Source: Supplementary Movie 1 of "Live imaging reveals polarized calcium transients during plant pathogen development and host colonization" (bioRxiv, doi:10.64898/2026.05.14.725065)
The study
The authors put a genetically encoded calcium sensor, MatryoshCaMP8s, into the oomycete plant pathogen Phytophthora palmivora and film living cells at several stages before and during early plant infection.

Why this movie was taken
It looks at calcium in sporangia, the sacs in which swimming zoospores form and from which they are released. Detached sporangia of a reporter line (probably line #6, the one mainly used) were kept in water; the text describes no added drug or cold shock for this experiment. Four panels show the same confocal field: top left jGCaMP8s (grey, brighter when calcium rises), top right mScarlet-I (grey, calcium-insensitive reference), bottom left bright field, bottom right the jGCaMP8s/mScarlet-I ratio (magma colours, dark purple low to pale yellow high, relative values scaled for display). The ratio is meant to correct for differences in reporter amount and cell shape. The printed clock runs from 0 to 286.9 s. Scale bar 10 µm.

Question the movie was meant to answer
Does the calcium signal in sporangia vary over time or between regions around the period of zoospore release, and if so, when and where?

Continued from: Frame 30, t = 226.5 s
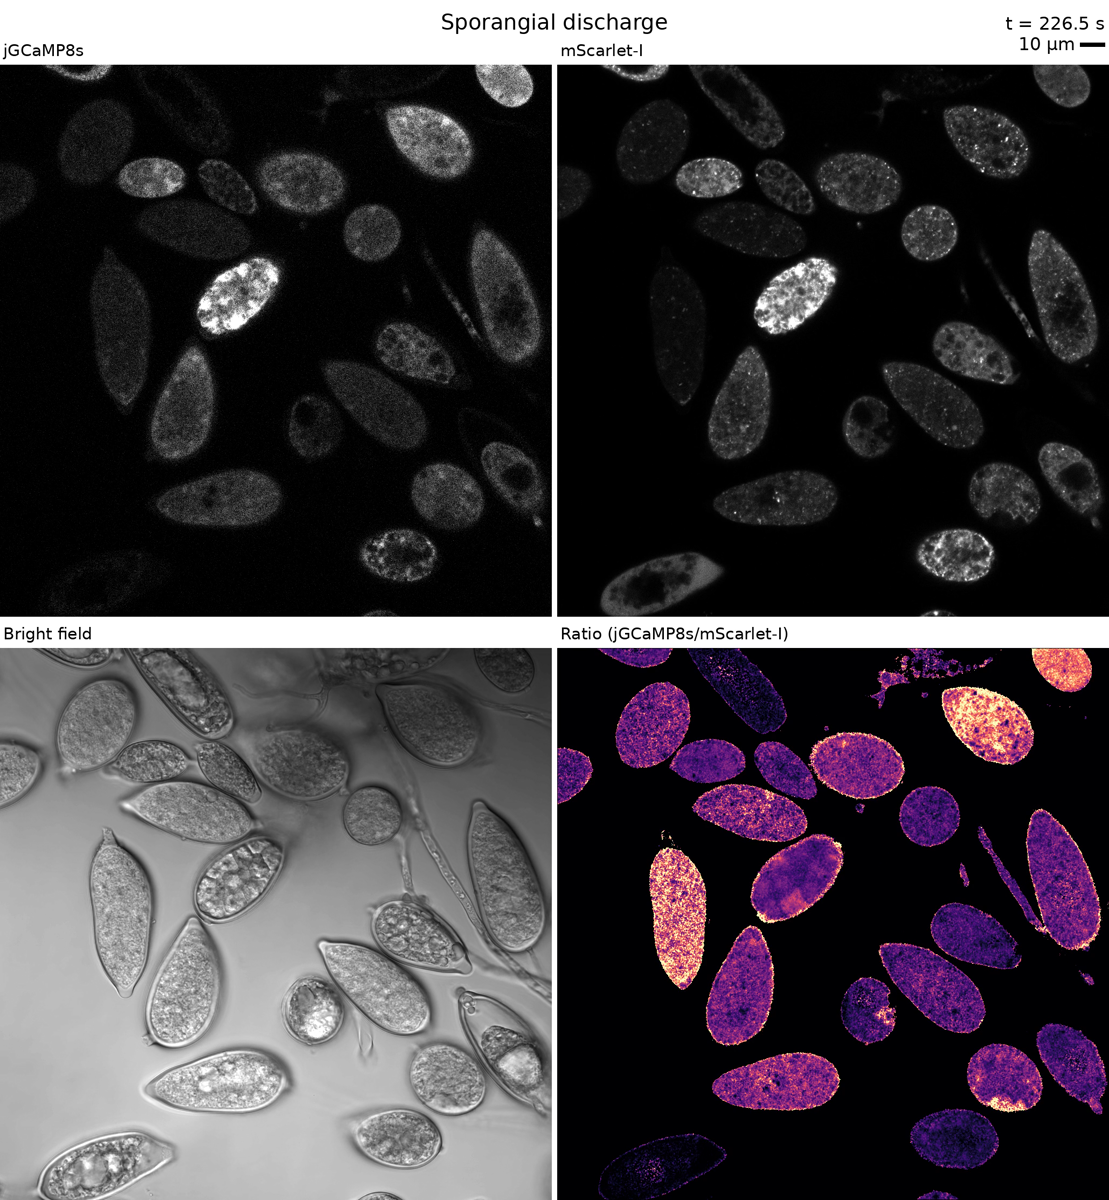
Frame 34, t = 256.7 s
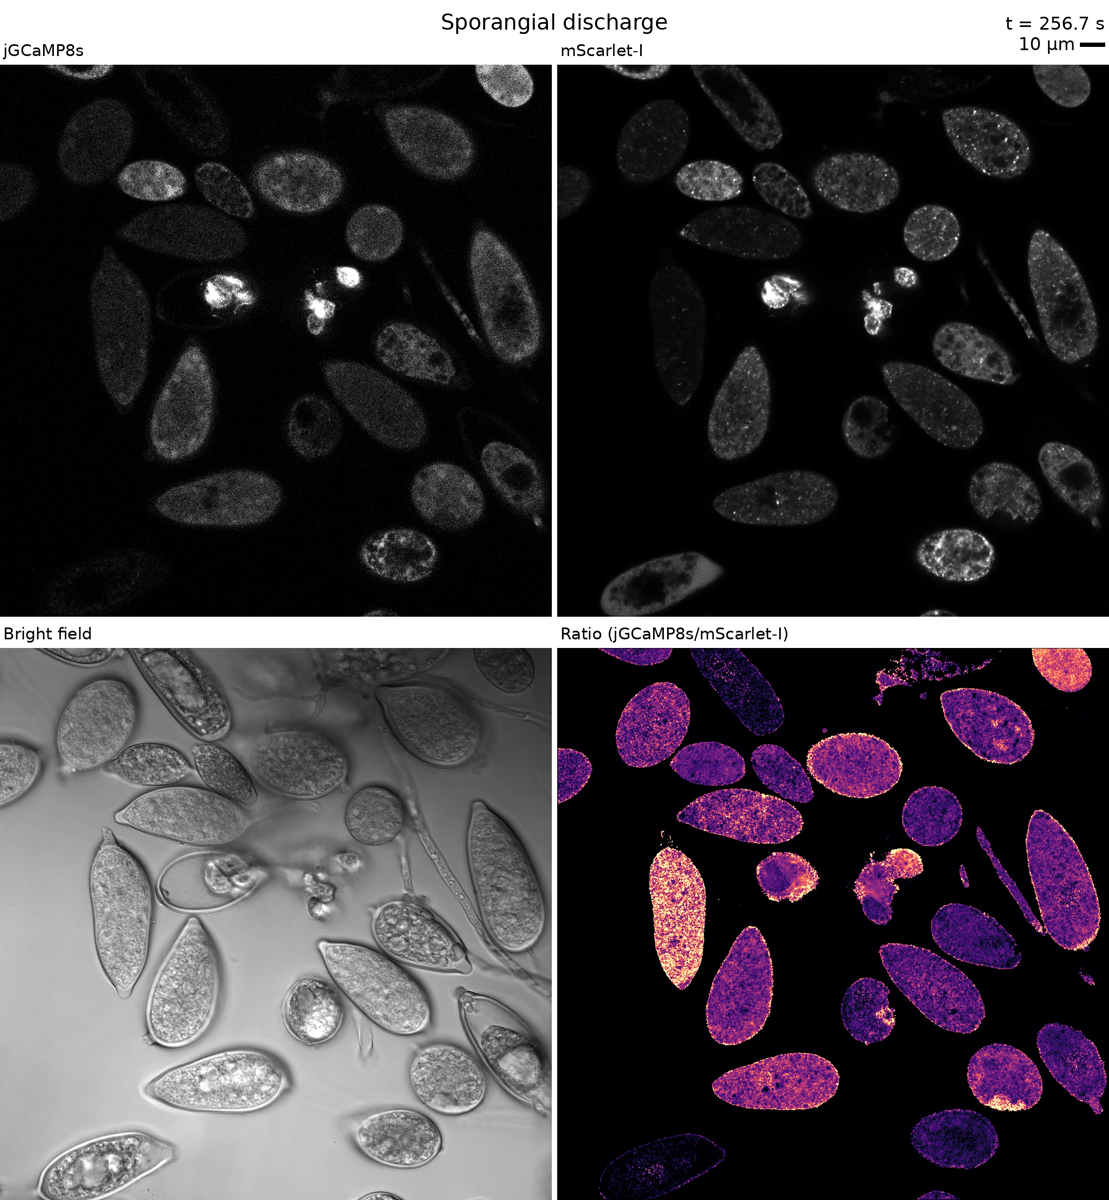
The lumpy sporangium discharges: its papilla end opens, and by 242 s a lobe squeezes out through a narrow neck while most of the contents are still inside as distinct faceted blocks. By 257 s the wall is a nearly empty shell holding a residual cluster near the exit, with bodies down to about 8 µm across outside. Stored osmotic pressure probably drives this expulsion, as proposed for other oomycetes. The separate blocks and bodies strongly favour completed cleavage, though they remain clumped and swimming is not evident.

The ratio rises at the exit, in the emerging lobe and along one flank, while the core stays low. By 257 s one released body is high and others are low, and the residual cluster is highest on its exit-facing side. Calcium therefore probably varies between zoospores during release, although fast movement between channels could distort the ratio. No sporangium-wide rise is caught beforehand.

The papillate sporangium's cell-wide rise collapses by 242 s, leaving small hotspots and a closed papilla, so such a spike does not ensure prompt discharge.

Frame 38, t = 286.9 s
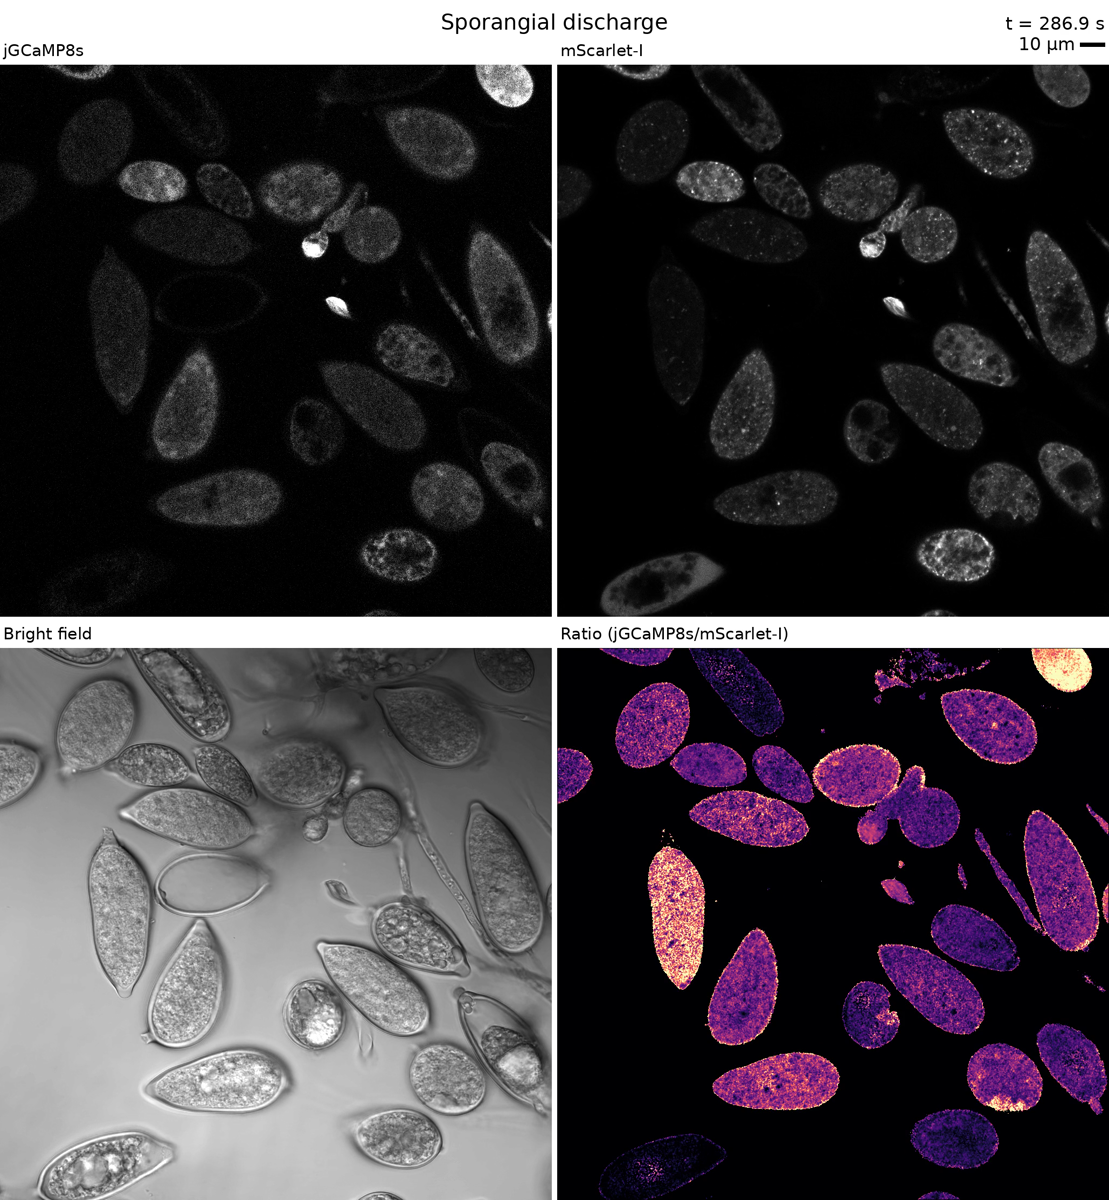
The sporangium finishes emptying, about 45 s after its opening was first seen. At 272 s one small body with a high ratio remains near the exit; by 287 s only the walled shell is left. Outside, the clump breaks into separate rounded, tapered and stretched bodies, supporting completed cleavage. They have moved among the neighbouring sporangia, and others have probably left the focal plane or field. Slow swimming is possible, but outflow could also carry them. The remaining bodies have mostly moderate to low ratios, so high calcium probably does not persist in all of them, though I cannot track individuals.

The oval sporangium that had turned into view and pulsed at 90 s now spikes across its whole cytoplasm at 272 s and recovers by 287 s. jGCaMP8s brightens without a matching mScarlet-I rise, favouring calcium. The cell shifts about 5 µm between 257 and 272 s, but in this plane released bodies are still about 10 µm away and reach it only by 287 s, after recovery. Flow or contact out of plane might have triggered it; its earlier pulse makes coincidence at least as likely. The corner sporangium reaches a second large cell-wide rise at 272 s and holds it at 287 s without discharging, so such rises can recur and do not by themselves predict prompt release.

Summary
P. palmivora* sporangia divide their cytoplasm into zoospores, then expel them through the papilla, probably under osmotic pressure. In this untriggered population, one of about two dozen sporangia discharged. It was lumpy from 0 s, showed scattered, partly zoospore-sized ratio patches from about 106 s that came and went, and began opening between 226 and 242 s. It was nearly empty by 257 s and only a shell by 287 s. The released bodies were separate, supporting completed cleavage, but swimming was not demonstrated.

Other sporangia raised calcium on their own schedules without discharging, with jGCaMP8s brightening and mScarlet-I not. The elongated one pulsed at its pedicel end at 30 s. The oval one pulsed regionally at 90 s and spiked at 272 s. The papillate one fired a regional pulse at 151 s and a cell-wide rise at 226 s that collapsed by 242 s. The corner one rose at 181 s, recovered by 196 s, and rose again at 272–287 s. Calcium entry or store release followed by clearance is the likeliest cause. Most others kept steady jGCaMP8s, but mScarlet-I faded by about 30% across the field, probably by bleaching, so ratios drift upward and slow rises should not be read as calcium.

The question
Partly answered. Calcium signal varies in time and space. Before release, the discharging sporangium showed local patches (106–136 s, 181–226 s) while much of its interior stayed low. During release, the ratio rose at the exit, in the emerging lobe and along one flank (242 s), and differed between released bodies (257 s). No sporangium-wide rise was caught beforehand, though sampling every 15 s could miss one. In *P. cinnamomi*, cold shock raises sporangial calcium transiently and then in a sustained way, the transient being needed for cleavage [PMC4820453]; here cleavage was probably already complete, so that step was not filmed. Cell-wide rises occurred in sporangia that stayed closed (181, 226, 272, 287 s), so they do not predict prompt release. With one discharge, and fast motion possibly distorting the ratio, the movie shows association, not cause.

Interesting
First, the emptied shell at 287 s still shows a thin outline in the jGCaMP8s channel, brightest at its two ends, with little in mScarlet-I. Wall autofluorescence therefore probably contributes to the high-ratio rims and poles, and similar background could raise the baseline ratio of faint cells such as the elongated sporangium, though not its 30 s pulse. I am fairly confident; imaging wild-type sporangia would test it.

Second, the pre-discharge patches could be individual zoospores signalling independently after cleavage. I am moderately sure: patches of about 7–9 µm match the smaller released bodies, and dark rings about 3 µm across that come and go could be water expulsion vacuoles, but membranes are unresolved. A plasma-membrane dye with faster imaging would show whether patches stop at cell boundaries.

Third, the oval sporangium's 272 s spike came as it shifted and released bodies approached, so it may sense flow or material from a discharging neighbour. My confidence is low: visible contact came only after the spike, and the same cell had pulsed before any release. Counting spikes near and far from many discharges, then comparing gentle flow with added discharge fluid, would separate response from coincidence.

